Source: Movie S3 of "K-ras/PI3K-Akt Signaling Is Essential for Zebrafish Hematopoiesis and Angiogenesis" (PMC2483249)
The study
The authors use antisense morpholinos to lower K-ras, a small GTPase, in zebrafish embryos, and examine blood formation and blood vessel formation. They also test which signalling pathways downstream of K-ras are involved.

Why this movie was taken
It is the untreated control of a pair; the matching movie shows the same vessels in an embryo injected with k-ras morpholino. A live wild-type embryo at 2 days post fertilization is filmed at the dorsal aorta and posterior cardinal vein, the vessels named in the caption. It is a single colour view, apparently in transmitted light; no fluorescent marker or stain is mentioned, so the colours are not a reporter readout. The frames have no labels, clock or scale bar. Frame interval, real duration, magnification and the embryo's orientation in this movie are not stated. The file has 441 frames, of which about 294 are distinct, so some frames are repeats. The field of view shifts between the first and last frames.

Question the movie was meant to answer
What does red blood cell circulation look like in the dorsal aorta and posterior cardinal vein of a wild-type embryo at this age?

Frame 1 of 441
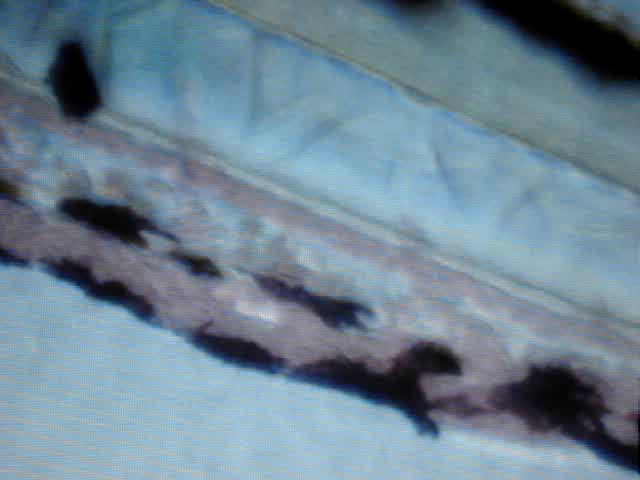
The main axial circuit of a 2-day zebrafish embryo appears full of blood. The heart drives blood tailward through the dorsal aorta, and the posterior cardinal vein returns it toward the heart. Here the aorta is the narrow, haemoglobin-tinted band just beneath the notochord, whose large vacuolated cells show as curved partitions. The vein is the broader tinted band along the ventral margin, partly hidden by melanophores. The same melanophores appear in the companion wild-type movie of the caudal vessels (Movie S5), so this is the tail, where these vessels are usually called caudal artery and caudal vein. The paler tissue between them may be the caudal haematopoietic tissue.

From other work, circulation begins at about one day, and the red cells at this age are mostly primitive erythrocytes from the intermediate cell mass (PMC10415360). Sustained flow needs both enough of these cells and continuous, open endothelial tubes, so watching the blood tests both together. This untreated embryo sets the baseline against which K-ras knockdown is judged.

In this frame both bands are continuously tinted over long stretches, consistent with abundant red cells in open vessels. A pale patch in the vein could be a cell-poor pocket or intervening tissue. Individual cells are not resolved, and a still cannot show flow, its direction or its pulse.

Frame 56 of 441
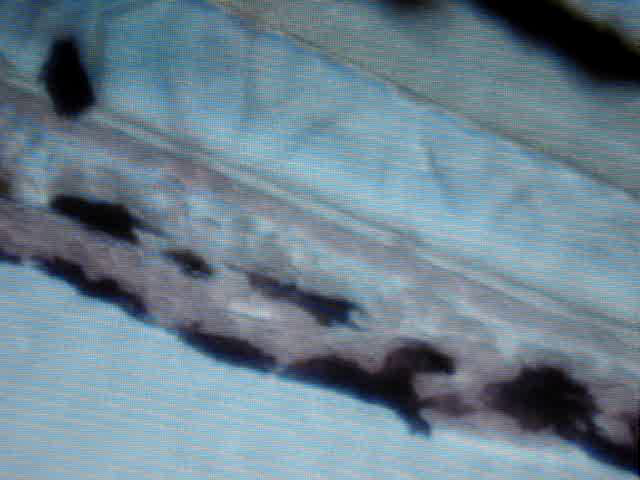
Red cells are flowing, and in the vein the flow can be read: the fine mottling in the ventral vein travels headward, as venous return should. Blood there advances by about one aortic width every four to five frames, while notochord and melanophores move only with the slow drift of the embryo. The vein is therefore open and perfused, not just filled with stalled blood. The aorta under the notochord also stays tinted along its visible length, but its texture changes too much between pictures to follow, as fast arterial flow would do, so its direction is not read here. Neither vessel empties, widens or collapses, and no heartbeat can be picked out. The duller tint is shared by the whole field, so it does not show a loss of haemoglobin or cells.

The pale patch in the vein keeps its place relative to the neighbouring melanophores. A cell-poor pocket carried by this flow would have moved on, so the patch is more likely fixed tissue, perhaps an island between venous channels. In other work, the caudal venous plexus at this age still contains such islands (PMC10706262).

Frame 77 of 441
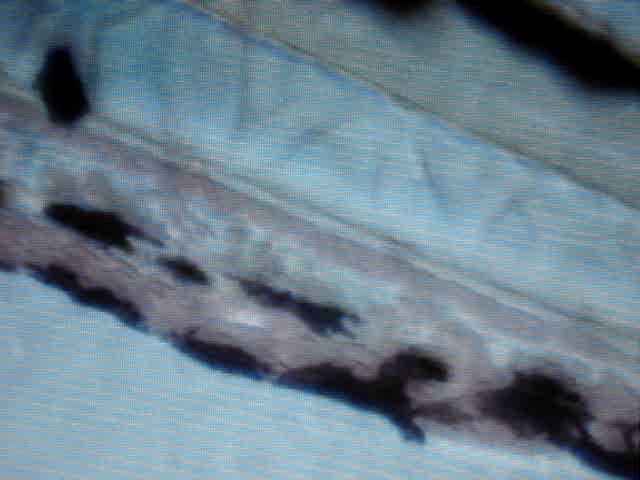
The circulation keeps the same state: venous blood still runs headward at about the same pace, roughly one aortic width every four to five frames, and red cells fill both vessels without either emptying or changing calibre. A steady return at an unchanged pace fits a low-resistance venous channel fed continuously from the tail. Arterial blood again changes too fast between pictures to follow. No heartbeat can be read from the vessel walls; arterial pulsation at this age would show mainly as cells speeding and slowing, which the artery does not reveal here.

The pale patch in the vein again holds its place beside the same melanophore while blood passes it, which strengthens the reading of a fixed tissue island. Its brightness and outline vary slightly from moment to moment. Red cells passing around or across it could cause this, although small image jitter would also show at such a bright edge.

The blood looks smooth or faintly streaked along the vessels, while the melanophores keep their fine processes. Cells moving during each exposure probably smear this way, though low contrast between packed cells adds to it. The melanophores keep their shape, so their pigment is not visibly redistributing.

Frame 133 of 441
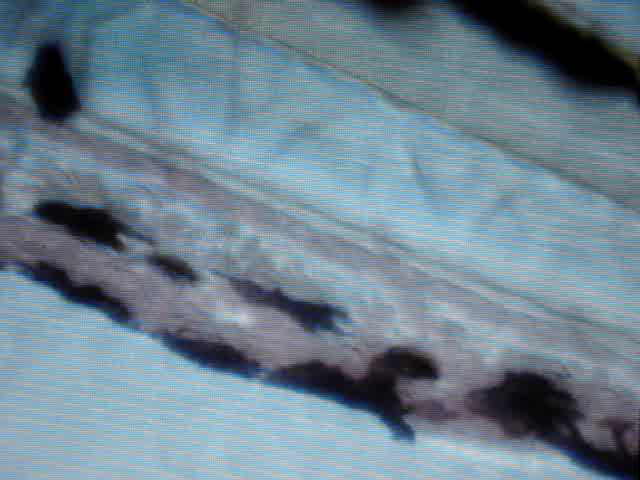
Red cells keep circulating: texture in the ventral vein still moves headward at an unchanged pace, about one aortic width every four to five frames, as the embryo drifts slightly in view. In the aorta a faint shift in the opposite direction, tailward, appears between some pictures, as expected of the arterial limb, but it is too weak here to be sure. Both vessels remain tinted along their visible lengths and keep their calibre. For an untreated embryo, this fits enough primitive erythrocytes moving through open endothelial tubes.

The aorta has a slightly redder spot under the notochord, at the same place relative to the nearby melanophores as in the earlier frames. A travelling cluster of cells should not stay there, so passing blood may look denser at this point because the light path is deeper or a branch begins there. Being so persistent, it is not just colour noise.

The tissue between the vessels also changes in fine mottling below this spot. Cells moving through small venous channels could produce that, but none can be followed. The heartbeat remains unread.

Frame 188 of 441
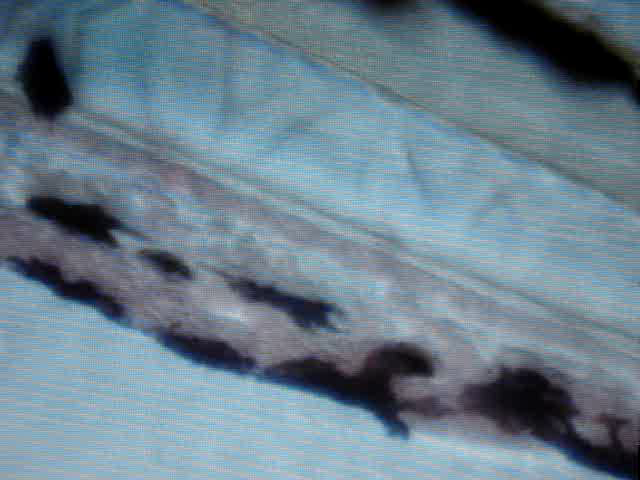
The circulation holds its state, and it is moving: venous blood continues headward at about one aortic width every four to five frames, with no sign of slowing. Red cells still fill the aorta and the ventral vein, and neither vessel empties or changes calibre. A lasting stoppage would freeze the venous texture and often leaves some stretches packed and others clear; neither happens. Arterial blood again changes too quickly between pictures to follow reliably.

The more strongly tinted spot in the aorta keeps its place under the notochord, moving only with the nearby melanophores as the embryo drifts. Blood probably has a longer light path there, perhaps at a bend or the mouth of a branch, although no branch is resolved. A few red cells stuck to the endothelium would also stay put.

The pale patch in the vein keeps its place too, although the blood around it is moving, as expected of a tissue island. Fine texture around the venous channels varies as blood passes. The heartbeat remains unread.

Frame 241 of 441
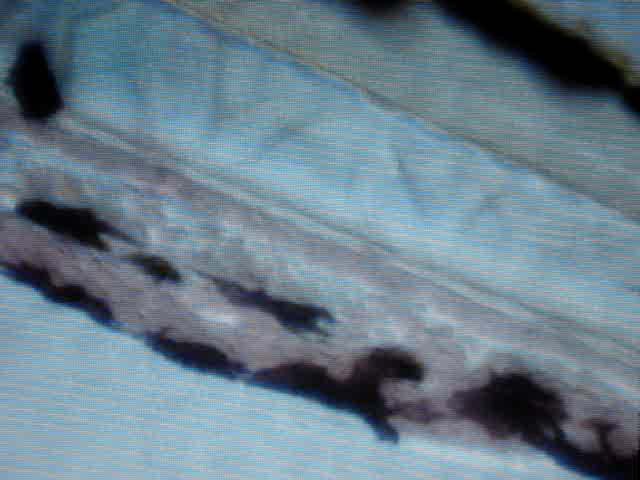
The circulation again shows no visible change of state. Venous blood runs headward at the same pace, about one aortic width every four to five frames, and red cells fill both the aorta and the ventral vein. Neither vessel drains, packs unevenly or changes calibre, so output from the heart and return from the tail appear to stay balanced.

The more strongly tinted spot in the aorta stays in register with the nearby melanophores. Its tint flickers from picture to picture, but no more than the rest of the aorta or even the notochord does, so the weaker look near the end is not a loss of cells. The blood texture at the spot changes between pictures much more than still tissue does, which fits cells passing a fixed bend or branch mouth better than cells all stuck to the endothelium.

Late in the interval the notochord partitions, melanophores and vessels shift together without the body axis bending, so this is drift rather than a muscle twitch. The pale venous patch moves with them, still behaving like a tissue island. Arterial direction and the heartbeat remain unread in this stretch.

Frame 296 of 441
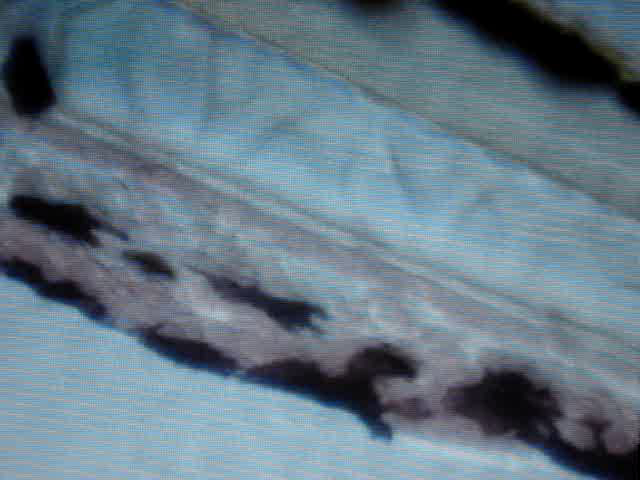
Blood keeps circulating through both limbs of the circuit. Venous blood still moves headward at about one aortic width every four to five frames. In the aorta, paler and denser groups can now be matched between a few pictures, most clearly near frame 278, where they step tailward by about one and a half aortic widths. That is opposite to the vein, as an arterial limb should run, and at least as fast. Most other pictures show aortic texture that cannot be matched, probably because the blood moves too far between them.

Red cells still fill both vessels, with no stretch emptying or changing calibre. The embryo only drifts slightly, carrying vessels, notochord and melanophores together without bending.

The more strongly tinted spot in the aorta stays in register with the melanophores below it. Its tint varies no more than the colour flicker elsewhere, so its swings say nothing about cell number. The pale venous patch stays put while blood passes, still fitting a tissue island. For this control, the frames now support real flow in opposite directions in the two vessels; the pulse remains unread.

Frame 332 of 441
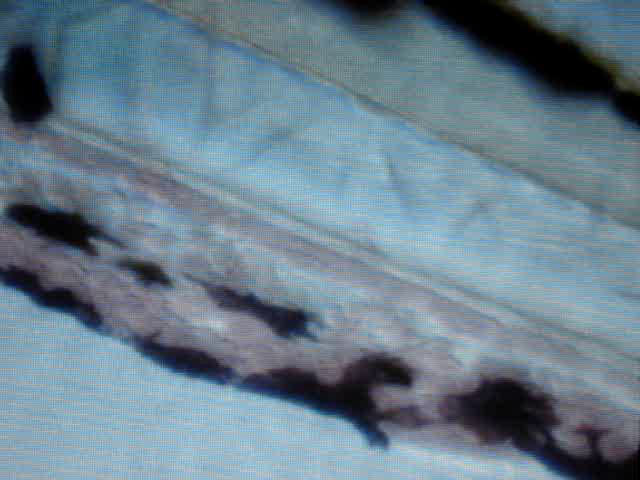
Circulation continues unchanged: venous blood moves headward at about one aortic width every four to five frames, and a fainter tailward shift shows in the aorta between some pictures. Red cells still fill both vessels, and neither vessel empties, packs up or changes calibre. Late in the interval the blood in both vessels briefly looks redder, but the whole image softens and shifts in tone at the same moment, so this does not show a surge of cells or a heartbeat.

The denser spot in the aorta keeps its place in register with the melanophores below, and its tint relative to the rest of the aorta stays within the usual flicker. Its position therefore probably reflects local anatomy. The pale venous patch dims and sharpens without leaving its melanophore, still fitting a tissue island bordered by moving blood.

Notochord, vessels and pigment cells drift together at the end, without bending of the axis. Steady venous return shows that these vessels are open and well supplied with red cells, while the heartbeat itself remains unread.

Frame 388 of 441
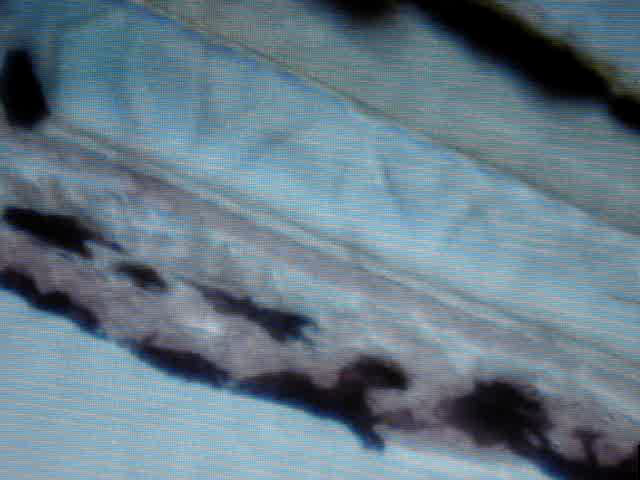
The two vessels carry blood in opposite directions, as the arterial and venous limbs of one circuit should. Aortic groups of red cells, with paler gaps between them, step tailward by about one and a half aortic widths between successive pictures, most clearly near frames 349 and 368. Venous blood moves headward by about one aortic width over the same step. Arterial blood therefore looks faster, although only some arterial pictures can be matched, perhaps the slower ones. For this untreated embryo, that shows open vessels with an ample supply of moving, mostly primitive, erythrocytes.

Neither vessel drains, packs up or changes calibre. The denser spot in the aorta keeps its place above the melanophores while groups of cells move past it, so it is probably local anatomy. Its flicker does not match that of the tissue between the vessels, and neither can be read as a pulse. The tracked steps in the aorta come too irregularly, and the pictures too slowly, to give a heart rate.

The pale venous patch stays beside its melanophore, as a tissue island would.

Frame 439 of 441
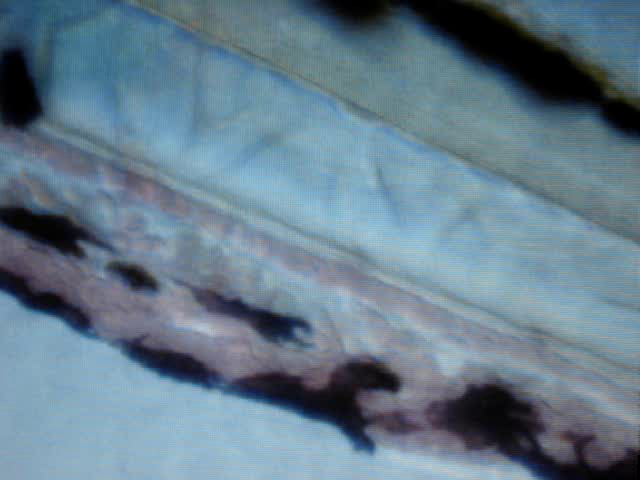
Flow in both directions continues to the end of this stretch. Venous blood runs headward at its usual pace, about one aortic width every four to five frames, and aortic groups step tailward by about one and a half aortic widths where they can be matched, most clearly near frames 406 and 419. Neither vessel drains or changes calibre.

By the last frames, from 436 to 439, the aortic blood looks uneven, with several denser patches separated by paler gaps under the notochord. These are probably groups of primitive erythrocytes with plasma between them. The same pattern holds over these frames although the image noise changes strongly among them, so the gaps belong to the blood and not to a cleaner picture. Cells that slow between heartbeats would smear less and look like this, but a single episode cannot establish a pulse.

The long-tracked dense spot is still in place and is now one of several patches. The pale venous patch looks longer but keeps its place beside the melanophore, still fitting a tissue island, with faint lines nearby that may be channel walls.

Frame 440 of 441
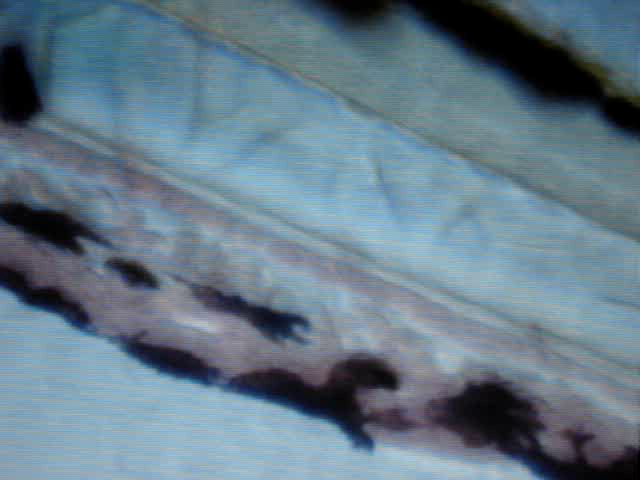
Blood moves on in both vessels between these two frames. The aortic blood no longer looks patchy: one frame ago denser groups alternated with paler gaps under the notochord, and now the aorta is a more even, faintly streaked band. The venous texture moves headward at the same moment, by a little less than one aortic width, while notochord and melanophores hold still, so a new moment of circulation has been recorded. Primitive erythrocytes moving quickly in the artery could rearrange or smear this much in one picture. Softer imaging is a weaker explanation, because the gaps survived noisier frames just before. The aortic groups cannot be matched to new positions downstream, so this step alone does not give arterial speed.

The long-tracked dense spot loses contrast with the other patches but keeps its place. The pale venous patch stays beside its melanophore, as a tissue island would, and neither vessel changes calibre. For this control, the frames show open vessels well supplied with flowing red cells; the heart rate remains unread.

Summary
The heart of a 2-day zebrafish embryo sends blood tailward through the dorsal aorta, and the posterior cardinal vein returns it. From other work, this circuit needs enough primitive erythrocytes and continuous, open endothelial tubes. Here haemoglobin tints the aorta beneath the notochord and the broader ventral vein from frame 1 to frame 440; real durations are not stated. The same melanophores in the companion Movie S5 place the view in the tail. Venous blood moves headward throughout, at about one aortic width every four to five frames, with no lasting change of pace. Aortic blood is usually too fast to follow, but near frames 278, 349, 368, 406 and 419 groups of red cells step tailward by about one and a half aortic widths over the same time. Neither vessel drained, packed up or changed calibre. A pale patch in the vein kept its place beside one melanophore while blood passed, so it is probably tissue between venous channels. A denser aortic spot was present from the start and stayed in place, flickering no more than other sites. From frame 436 to 439 the aortic blood looked patchy, and at 440 it was more even as the venous blood moved on. The embryo drifted in view without bending.

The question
The movie answers it well. Wild-type circulation at this age appears as two blood-filled vessels with opposite flow: a steady, dense headward return in the broad vein and a faster-looking tailward supply in the narrow aorta. The venous reading is firm in every interval; the arterial one rests on a minority of pictures, perhaps the slower ones. Speed in real units and heart rate remain unread, because no scale is given and the picture changes only about once in four to five frames. One embryo cannot show what K-ras does without comparison with its k-ras morpholino partner.

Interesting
First, the pale patch in the vein may be a tissue island in an unfinished venous plexus, which would mean the vein is still remodelling. In other work, most circulating cells at 48 hours already run through the aorta and the most ventral vein while spare plexus loops are still being removed (PMC10706262). I am confident that the patch is fixed, and less sure what it is. An endothelial reporter such as kdrl:GFP with a red-cell reporter such as gata1:dsRed, imaged over hours, would show whether blood passes around it and whether it shrinks.

Second, the denser aortic spot may mark a bend, a branch mouth or adherent red cells. Blood texture changes there from picture to picture, which favours passing cells, but confidence is low about the structure. High-speed imaging with both reporters would separate these.

Third, changing texture in part of the tissue between the vessels may come from small venous channels in caudal haematopoietic tissue. That is a guess. Angiography would test for channels, and a stem-cell reporter such as cd41:GFP, followed past 2 days, would test for blood-forming cells settling there.

